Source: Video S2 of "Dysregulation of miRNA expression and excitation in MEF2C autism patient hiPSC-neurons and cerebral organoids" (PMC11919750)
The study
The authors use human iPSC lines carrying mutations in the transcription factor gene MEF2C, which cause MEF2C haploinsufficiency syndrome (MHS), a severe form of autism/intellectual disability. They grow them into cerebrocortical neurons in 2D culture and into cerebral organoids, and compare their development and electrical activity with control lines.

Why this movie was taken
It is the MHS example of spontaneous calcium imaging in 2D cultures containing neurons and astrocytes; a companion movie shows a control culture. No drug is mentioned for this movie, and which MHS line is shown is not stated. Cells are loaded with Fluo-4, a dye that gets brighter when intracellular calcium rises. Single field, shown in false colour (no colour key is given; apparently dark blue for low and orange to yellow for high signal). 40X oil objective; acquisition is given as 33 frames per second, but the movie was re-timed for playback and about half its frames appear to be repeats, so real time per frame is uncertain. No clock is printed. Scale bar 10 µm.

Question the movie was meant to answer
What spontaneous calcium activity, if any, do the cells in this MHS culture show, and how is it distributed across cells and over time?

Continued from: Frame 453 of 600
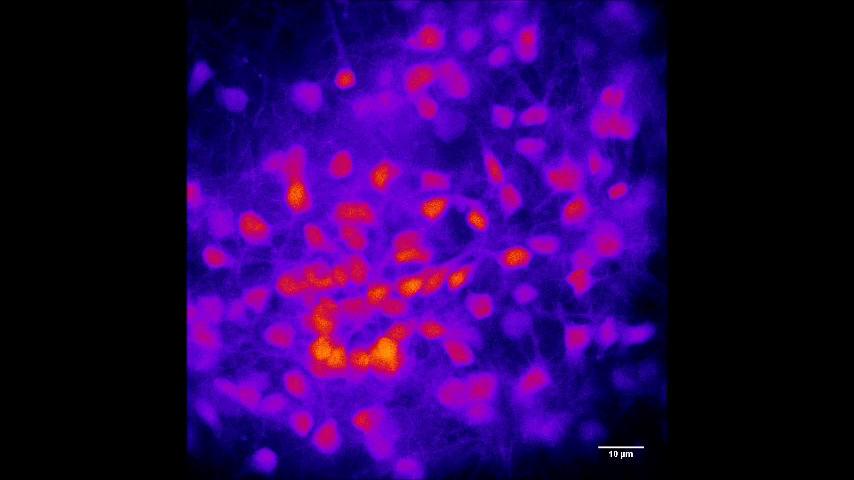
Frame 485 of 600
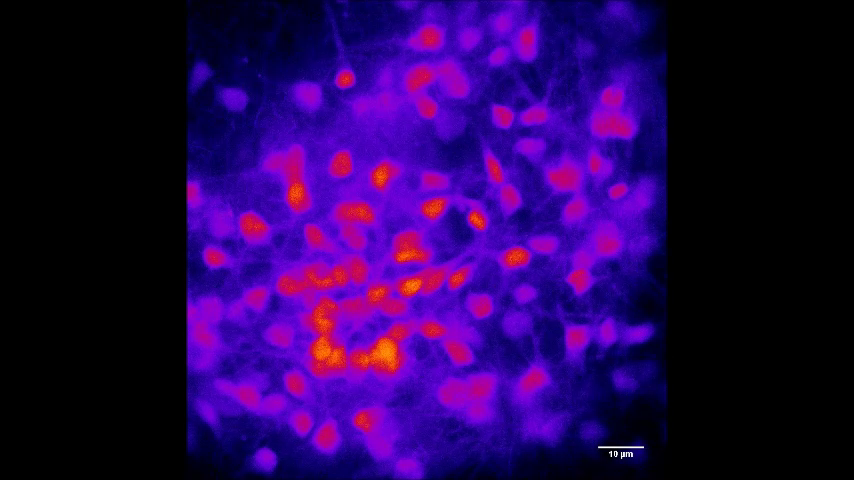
The neurons take longer than usual to recover, then fire together again. Fluo-4 drops in most somata and in the neurite haze by about frame 467, stays low through 476, then rises across the field between 479 and 482. The wait since the burst at 453 is close to 29 frames, longer than the usual 20 or so. The delay comes after calcium has largely cleared, so clearance alone probably does not set the rhythm; residual synaptic depression, slow potassium currents or the chance arrival of enough early spikes could all matter.

Participation shifts again. A soma in the right half, just below a larger bright one, was strong at 453 but barely responds now. The right-hand end cell of the central row makes a small private rise near 476 to 478, some five frames early, yet adds nothing when the field fires. Its early spiking was therefore not followed at once by the burst. The left cell of a pair in the upper right does the reverse, jumping by 482 to well above its level at 453.

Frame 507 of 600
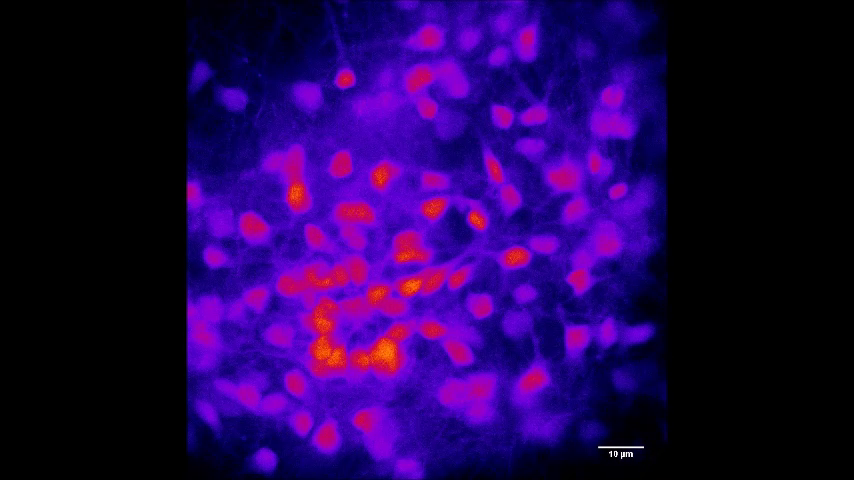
The neurons recover from the burst near frame 482, and by 507 some appear to be firing again. Fluo-4 falls in most somata and in the neurite haze through about 496 and stays relatively low through 503. By 507 it is higher in the isolated soma right of the upper-left stacked pair, the lower cell of that pair and the soma beside the central curved process. The upper cell of the column above the lower-left cluster has begun rising by about 503. This comes about 25 frames after the last burst, near the usual rhythm, but the field as a whole is not yet bright. It may be the onset of a shared burst, or a weaker one with fewer cells.

The isolated soma lagged in the bursts near 363 and 384, but here it rises among the first cells, weakening the idea that a weak or indirect input fixes its delay. The small soma at the left, active at 485, clears by 496 and stays low, so it has not joined.

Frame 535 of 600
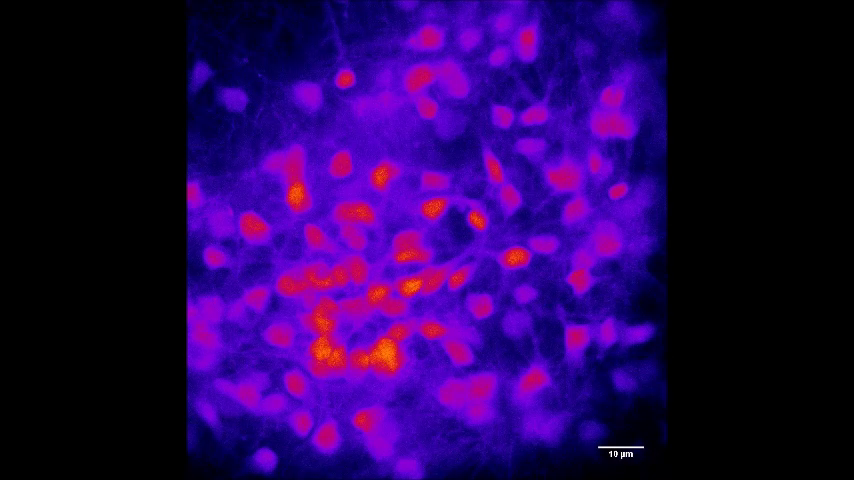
The neurons turn the tentative rise at 507 into a full shared burst, then recover and fire again together. Fluo-4 is high in most somata and in the neurite haze by frame 512, fades through 521 to 530, and rises across the field by 535. So 507 was the onset of a network burst, not a weak event confined to a few cells. The new burst follows roughly 25 to 28 frames later, and with the preceding intervals this hints at a slightly slower late rhythm, still within the variation seen earlier.

The small left-hand soma, low through 516, brightens only by 521 as its neighbours clear calcium, then fades. Delayed synaptic input or private firing could explain this. The isolated soma beside the stacked pair appears to rise again by 526, before the field, so its timing shifts from early to late between cycles. The small compact soma at the right joins more strongly at 535 than at 507.

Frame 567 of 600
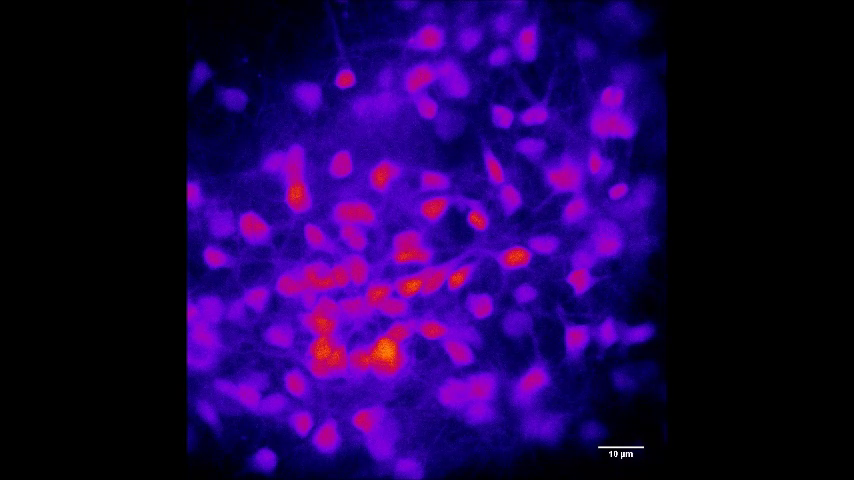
The neurons recover from the burst at 535 and fire together again sooner than usual. Fluo-4 fades in most somata and in the neurite haze through frame 549, jumps in both by 552, and is falling again by 558, with no further burst by 567. This spacing of about 17 frames is one of the shortest so far, yet the three waits before it were about 25 to 27. The later rhythm is therefore more variable, and on average still slightly slower, as expected if recovery sets a window and chance early spikes then help decide when the network ignites.

The small left-hand soma brightens by 537 to 539, a few frames after the shared burst, then joins the next one on time, so it can fire both off the beat and with the network. The upper cell of the column above the lower-left cluster peaks around 554 to 555, two or three frames late, while the isolated soma stays low until the burst and shows no early lead. The right-hand end cell of the central row brightens by 564 to 567 while most cells dim, probably another bout of its own spiking.

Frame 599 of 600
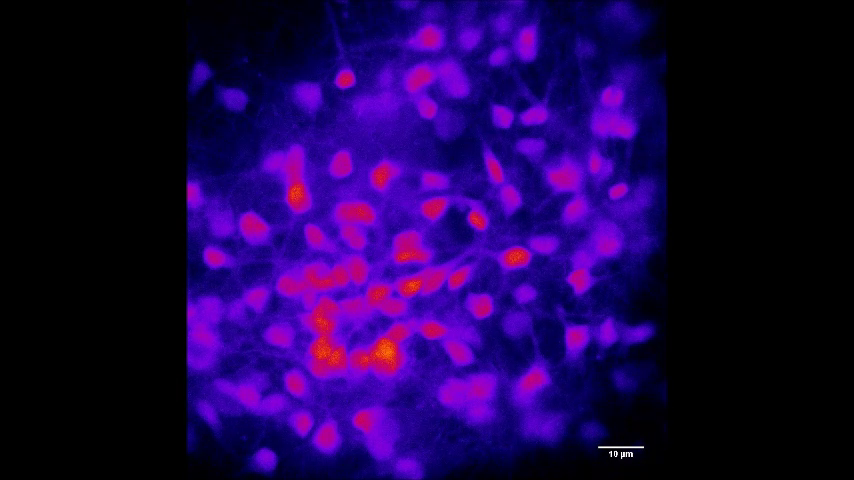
The neurons fire one more shared burst and are recovering as the recording ends. Fluo-4 jumps in most somata and in the neurite haze between frames 575 and 578, about 26 frames after the last burst, then fades, with no further burst by 599. The waits have lengthened from about 20 to 21 frames in the first half to about 23 to 24 in the second and vary more, so the cycle is loosely timed and slightly slower late on.

The isolated soma right of the stacked pair lags again, brightening further to 582. The small left-hand soma joins weakly and makes a larger rise at 590 to 592, probably through private firing or delayed input. The right-hand end cell of the central row has cleared the calcium it carried at 567, so that too was a transient.

Across the movie, this MHS culture sustains more than two dozen network bursts with shifting membership and no constant leader. The rise in a typical soma has shrunk to about a quarter of its first size, while the resting Fluo-4 level between bursts falls only slightly. The network is clearly active and connected, but each burst now brings a smaller calcium signal.

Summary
The cultured neurons form a recurrently connected network that repeatedly fires and recovers. Fluo-4 rises across most somata and the neurite haze within about five frames, with no consistent wave across the field, then fades over 10 to 20. This fits spike bursts opening calcium channels, followed by slower clearance. In rodent cortical cultures, similar synchronous calcium oscillations are reduced or suppressed by blocking sodium channels, L-type calcium channels, or AMPA and NMDA receptors [PMC3885603]. Glutamatergic synapses probably recruit the cells here too, and synaptic depression or potassium currents probably end each burst.

The field fires 27 bursts between frames 4 and 578, averaging 22 frames apart, and a 28th is just starting in the last frame. Waits range from about 17 (535 to 552) to 29 (453 to 482). They average about 21 frames in the first half and 23 to 24, with more scatter, in the second.

Membership shifted from burst to burst, with no constant leader. Some somata rose late, early or between bursts. The bursts also weakened: the rise in a typical soma fell from about half of its resting brightness to about an eighth, mostly in the first 200 frames, while the resting level of most cells changed little. Bleaching alone fits this poorly, unless resting calcium rose or the display hid it; fewer spikes per burst is another possibility.

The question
This MHS culture shows vigorous spontaneous activity: recurrent, field-wide calcium bursts, plus off-beat transients in individual cells. Frames 42–45, 167–170, 270–273 and 575–578 show shared rises; 39, 164 and 549 show recovery between bursts; 136 shows a cell active alone. Frames 317 and 453 show broad but unequal participation. The rhythm lasts throughout.

The companion control field behaves differently: single cells change brightness, but no more than about one in seven rise together, and no shared burst appears. Typical pairs of cells are far less correlated there (about 0.16, against 0.64 here).

The movie answers clearly for the pattern across this field, but only partly overall. Without cell markers, neuronal and astrocytic signals cannot be separated; playback timing leaves the burst rate in seconds uncertain. One field of each kind cannot show that MEF2C haploinsufficiency causes the difference. Mouse work points both ways: Mef2c heterozygotes have raised excitation relative to inhibition [PMC5684358], whereas deleting Mef2c in forebrain excitatory neurons lowers cortical network activity [PMC5094851]. Replicated cultures and matched controls are needed.

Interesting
First, the rhythm persists while its participants change, as in the alternating recruitment at 409 and 431. The network may have redundant routes to ignition. I am confident of the variability, less of its cause. Tracking every soma, silencing candidate early cells and blocking AMPA, NMDA or GABA-A receptors would test this.

Second, a small cell at the lower right switches from brief, burst-locked transients to sustained high calcium from about frame 106 to 160, then declines slowly over the rest of the movie with small burst-locked bumps on top. Tonic firing, store release or impaired extrusion could explain it; overlap with another cell is possible. Confidence is moderate. Patch recording with Fluo-4, store depletion and cell-type staining would discriminate.

Third, a few somata bright at frame 1, including one below the top-centre pair and a large one in the right half, lose signal steadily over some 300 frames while neighbours keep bursting; the first ends at about a third of its starting level. So smooth a loss suggests dye leak, bleaching or slow recovery of resting calcium more than the end of one transient; the field hardly drifts sideways, but focus drift is possible. Confidence is low to moderate. Ratiometric calcium imaging with a viability dye would test this.

